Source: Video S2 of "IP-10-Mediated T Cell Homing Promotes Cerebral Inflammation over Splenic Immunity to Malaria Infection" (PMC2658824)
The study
The authors infect C57BL/6 mice with the rodent malaria parasite Plasmodium berghei ANKA, block IP-10 with a neutralising antibody or use mice lacking the gene, and examine brain inflammation, disease and immunity to the parasite.

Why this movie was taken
It shows an infected mouse given an isotype control antibody (which does not target IP-10), on day 5 after infection. Companion movies show a naïve mouse and an infected mouse given anti-IP-10. The mouse is alive and anaesthetised, and a postcapillary venule on the brain surface (pial) is filmed through an opening in the skull with a ×40 water immersion objective. Injected rhodamine 6G makes circulating cells bright; it labels leukocytes and also parasitised red cells. Single greyscale panel. The printed clock runs from 10:56:09 to 10:56:24, about 15 s for 376 frames (about 25 frames per s). No scale bar; the venules studied were 25–50 µm wide.

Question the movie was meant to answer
How do the labelled cells in the brain venule behave, and do any interact with the vessel wall?

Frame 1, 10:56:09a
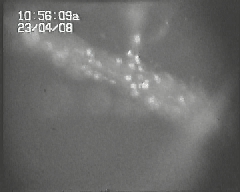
This pial venule drains blood from the brain surface, and a narrower side branch joins it partway along. Plasma and unlabelled red cells fill the lumen, and a thin endothelium lines it. Rhodamine 6G collects in mitochondria, so it marks leukocytes and parasitised red cells, while uninfected mature red cells, which have none, stay dark.

In a resting brain venule, few leukocytes touch the wall. When endothelium is inflamed, selectins and their ligands slow passing cells into rolling, and chemokines such as IP-10, acting through CXCR3 on activated T cells, can help integrins hold them on VCAM-1 or ICAM-1. Because the control antibody leaves IP-10 active, the movie tests how labelled cells behave when that signal is intact on day 5.

The venule already holds many labelled cells: about twenty discrete ones, densest where the branch enters and just beyond it, with others along both margins. Most appear compact rather than smeared, which suggests they are slow or stationary, since fast cells would streak within one video exposure. The clustering probably reflects adhesion to activated endothelium, perhaps favoured by disturbed flow at the junction. A single frame cannot separate arrested cells from slow rollers, nor reliably tell leukocytes from parasitised red cells.

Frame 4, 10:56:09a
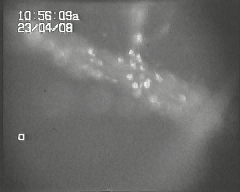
The labelled cells are holding their places on the venule wall while blood presumably keeps passing, which argues that they are tethered rather than carried along by the flow. Over this fraction of a second, the cells in the side branch, at the junction and along both margins keep nearly the same spacing from one another. The whole vessel and its cells shift together by a small amount, probably from breathing or the pulse, and the softer look of some cells on the upstream margin fits a focus change rather than detachment.

Freely flowing cells would have left their positions in this time, so these cells are either arrested or rolling very slowly. Firm arrest would fit integrins gripping endothelial ICAM-1 or VCAM-1, but neither molecule is labelled here, and the interval is too short to exclude slow rolling. No cell can be seen arriving, letting go or crossing the wall.

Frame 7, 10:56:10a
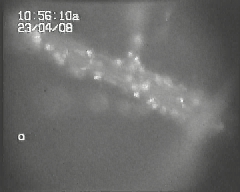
Labelled cells line the venule wall at several depths, so adhesion extends well beyond the junction. In this fraction of a second the focus moves through the vessel, probably because the brain moves with breathing or the pulse. Cells at the junction and in the side branch soften, while others sharpen along the opposite margin and toward both ends of the venule. Most of these were already faint glows in the same places, so the apparent gain is not a burst of new arrivals. This corrects the first note: the clustering at the junction was at least partly a focal-plane effect, and it is weaker evidence for disturbed flow there.

The cells that can be followed keep their positions relative to one another, again fitting arrest or very slow rolling. Such widespread attachment probably reflects endothelium activated along this whole segment. Faint lengthwise streaks in the lumen may be cells passing quickly, but they are too indistinct to track.

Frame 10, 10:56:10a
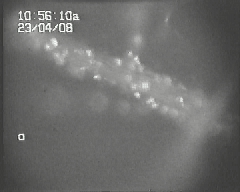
Most labelled cells remain held on the venule wall, but one near the end of the segment farthest from the far bend is mobile. A bright cell there advances toward the junction by nearly three cell widths within about a tenth of a second, passing a neighbour that does not move, and it can be seen partway in the frame between. It then barely advances over the next frame, so it travelled in a hop and then slowed, as leukocytes do when bonds to activated endothelium break and re-form. The wall therefore seems to hold both firmly attached cells and looser ones.

A faint glow persists at the starting place, probably another cell below the focal plane. The slowing is too short to call arrest. The cells at the junction and along both margins keep their spacing, which strengthens the case for stable attachment there.

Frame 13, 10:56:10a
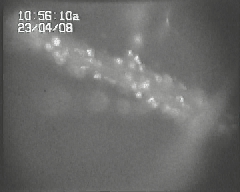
The loose cell near the segment's far end now looks like a slow roller rather than a cell that hopped and stopped. Over about a tenth of a second it creeps roughly a third of its own diameter toward the junction, while the neighbour beside it barely moves. If this venule is within the 25-50 µm studied, that is roughly 15-30 µm/s, close to the mean of about 33 µm/s reported for P-selectin-dependent leukocyte rolling in mouse cremaster venules of about 30 µm (PMC3102115). This revises the pause described in the last note: its bonds to the endothelium are probably turning over at the wall rather than locking. The step is small and brain motion continues, so it needs following.

The cells at the branch mouth and along the upstream margins shift only slightly and mostly together, as attached cells would. A cell on the margin just past the junction has sharpened; it was already there, so it is no new arrival, but it also seems to be edging downstream more slowly than the roller, so it may not be firmly attached.

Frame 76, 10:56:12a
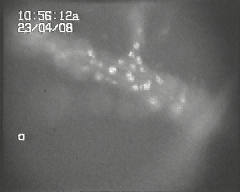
The venule wall is now handling cells in three ways: many stay put, some roll, and some let go and are caught again farther on. The earlier upstream roller crept along its margin for over two seconds at about a third to half a vessel width per second. It then blurred into streaks and, about a tenth of a second later, was a compact bright cell some three cell diameters nearer the junction, where it has since slowed to less than one diameter in about 0.4 s. That hop is several times faster than its rolling, as expected if all its bonds failed briefly and then re-formed. A second cell followed it, vanished from the upstream wall, and a new cell appeared beside one already held at the junction a few frames later, so it probably skipped past the first.

The cell on the margin just past the junction was not arrested: it rolled steadily toward the bend at about half a vessel width per second, passing a pair of cells that stayed put. This also gives the direction of flow.

The cells around the branch mouth largely kept their pattern, strengthening the case for stable adhesion there, although the one highest in the branch has crept down toward them.

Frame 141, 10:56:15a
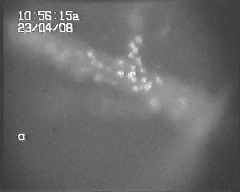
The venule is retaining labelled cells while still letting some creep along its wall, so the junction becomes more crowded. The cell recaptured upstream was not firmly arrested: it kept creeping, at under one diameter per second, then stepped forward and came up against the cells already held in the junction. Another bright cell swept along the same path, was caught where the first had been, and now creeps about two diameters behind it. Both move several times more slowly than the earlier rollers, perhaps because more bonds form here or flow near the wall is weaker.

The side branch is feeding the venule too. One cell has edged slowly down it, and another came quickly from farther up and has held near the mouth for about 0.4 s, so the mouth now has about two more cells. Another cell appears to have crept from the junction group to its downstream edge, and one rolls along the branch-side margin toward the branch.

Most other cells along the upstream margin and junction kept their sites for nearly three seconds. This supports stable adhesion, though studies of this malaria model have required 30 s (PMC3118350). The roller beyond the junction has moved on toward the bend or out of focus.

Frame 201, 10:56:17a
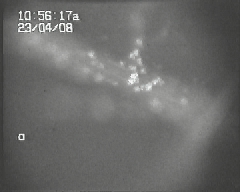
The venule wall is both storing cells and passing a few along, and the slow ones are piling up against those already held. The bright cell that was about two diameters behind the junction cluster crept forward by about a diameter per second or less until it touched and merged with it. The cluster now holds at least three cells that no longer separate clearly; it was probably slowed by cells already attached as much as by the wall. Similarly, the cell at the downstream edge of the junction crept on by over one diameter and now touches a steady neighbour, forming a short chain.

The side branch mouth has lost the cell that arrived quickly from above: it let go about 0.75 s after it was caught and probably passed into the junction. A cell rolling along the branch-side margin passed a steady cell at the lip of the branch and was then lost among the junction cells. Most others, including the upstream margin cells and those toward the bend, kept their places for over two seconds, extending the case for stable adhesion. No cell is seen crossing the wall.

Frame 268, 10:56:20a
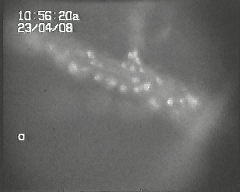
The pile-up at the junction has broken up. At 10:56:18, within about half a second, at least three cells left it and its attached chain. One skipped several diameters to near the bend in about a third of a second, and two others rolled after it at about a third to half a vessel width per second. They account for the new bright cells toward the bend. One cell remains about where the first junction cell sat, and the neighbours stayed put, so the wall let go of the late arrivals and kept most of the earlier ones. Contacts between crowded cells may have raised the drag on them, but nothing here measures force.

A labelled cell in the lumen crosses the junction as a streak and, one video frame later, is about a vessel width farther toward the bend. Given the 25-50 µm width, that is very roughly 1 mm/s, dozens of times faster than the rollers.

The cell highest in the side branch has slid down into the mouth rather than leaving. On the margin opposite the branch, cells have newly arrived, at least one after a quick slide, and are rolling toward the junction, with a large bright one behind them. Most other branch-mouth and upstream-margin cells keep their sites.

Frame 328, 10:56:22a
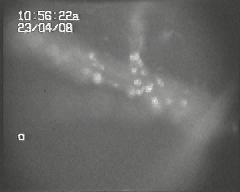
Rolling cells now follow one another along the margin opposite the branch, and attached cells do not always stop them. The large bright cell farthest upstream crept nearly four diameters toward the junction in just over two seconds, about a third of a vessel width per second, while fixed neighbours on the same margin stayed put. Ahead of it, a middle cell closed from about two diameters to almost touching a stationary junction cell. The leading cell had already passed that stationary cell and continued to the pair beyond the junction. This fits rolling on short-lived bonds past neighbours held more firmly; whether the middle cell will stop is unknown.

Toward the bend, the two bright cells released earlier crept on and dimmed until they were lost, while a small cell beside them stayed sharp at its site. They therefore moved on along the wall, into deeper focus or round the bend, rather than simply fading in place.

Most branch-mouth cells and several at the junction kept their sites, consistent with stable adhesion. The cell at the upstream lip of the branch is an exception: it crept a little over half a diameter toward the mouth and then could no longer be made out. No cell is seen crossing the endothelium.

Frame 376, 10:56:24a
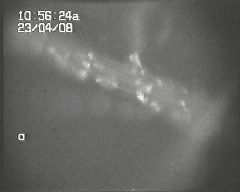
The venule ends the recording still holding a layer of labelled cells while others hop and roll along its wall. The large bright roller on the margin opposite the branch let go and slid about four diameters in roughly 0.15 s, five times a vessel width per second. It was caught just short of the junction and slowed again. It then crept up to and alongside the middle roller, and the two now form the bright cluster on that margin. In the last half second the cluster moved a little under one diameter past a steady neighbour, so it is still rolling on short-lived bonds rather than arrested.

As the focus plane shifts, cells at the branch mouth and in the junction dim together, then reappear at the same sites about a third of a second later, so they stayed attached while out of view. On the upstream margin, a small cell also held its place. Fresh cells are arriving at the upstream end, and one of them moved forward quickly in the last few frames, so the supply of rolling cells continues.

Overall, the wall supports rolling, brief recapture and sustained attachment, as expected of inflamed endothelium. Fifteen seconds cannot establish firm arrest, identify the cells or show IP-10's role, and none visibly crosses the wall.

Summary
This pial venule both retains and slowly passes rhodamine 6G-labelled cells. In inflamed vessels generally, short-lived selectin bonds support rolling and integrins support arrest; neither is labelled here. Between 10:56:09 and 10:56:24, about a dozen sites at the branch mouth, along the margins and just past the junction stayed occupied almost throughout, apart from drift shared by the tissue. Other cells rolled past them toward the bend at about a third to half a vessel width per second, very roughly 10-30 µm/s. Some rollers let go, slid three or four diameters in 0.1-0.2 s and were caught again. One cell crossed the junction as a streak near 10:56:20, at very roughly 1 mm/s.

The junction shows the turnover. One cell is there from the start. Rollers reach it from about 10:56:12, slow to about a diameter per second or less, and pile up. At 10:56:18 at least three cells leave the pile and its attached chain within about half a second, and one cell remains within about a diameter of the original site. The fixed kymograph line seems to empty partly because the tissue has drifted off it. The three late signals there are successive rollers on the margin opposite the branch. A rhythm of about 2.2 per second moves the whole field; breathing explains it better than a mouse heartbeat, which stays above 450 per minute under isoflurane (PMC4858227).

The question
The movie answers it well for behaviour: labelled cells interact with the venule wall in large numbers, by rolling, by release and recapture, and by attachment that outlasts the recording at many sites. In the companion recordings, the naïve venule shows passing streaks and at most a few small bright cells, none at one site for nearly the whole of its 11 s. The anti-IP-10 venule shows only one cell lastingly at its wall, with one or two bright cells moving beside it. This fits a role for IP-10, but it is one vessel per condition. Separate imaging of this malaria model also found rolling and adherent leukocytes by day 5-6, largely monocytes among the myeloid cells (PMC4102563). Fifteen seconds falls short of the 30 s used to define adherence in this model (PMC3118350). The label cannot separate leukocytes from parasitised red cells, and no cell visibly crosses the endothelium.

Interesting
First, the late arrivals at the junction held for two to three and a half seconds and then left almost together. Incoming cells may have caught on attached ones and increased the drag until bonds failed, or their bonds may simply have expired. Confidence is high for the release and low for the cause. Fast imaging with separate T-cell, monocyte and parasite labels would follow each collision.

Second, rollers alternate between steady creeping and sudden short slides, and several follow one another along the same tracks, including the margin opposite the branch, where two merge into the cluster seen at 10:56:24. Patches of adhesion molecules separated by poorer wall could explain this, as could flow pushed aside by the branch. Confidence is high for the paths and low for the cause. Mapping P-selectin, VCAM-1 and ICAM-1 in vivo, with flow velocimetry, would separate these.

Third, the branch mouth keeps most of its cells and gains more that creep down the branch, while the nearby junction loses its late arrivals. Slower flow or stronger adhesion there could explain this. Confidence is high for occupancy and low for mechanism. Longer recordings across many junctions, with integrin blockade and shear measurement, would test it.

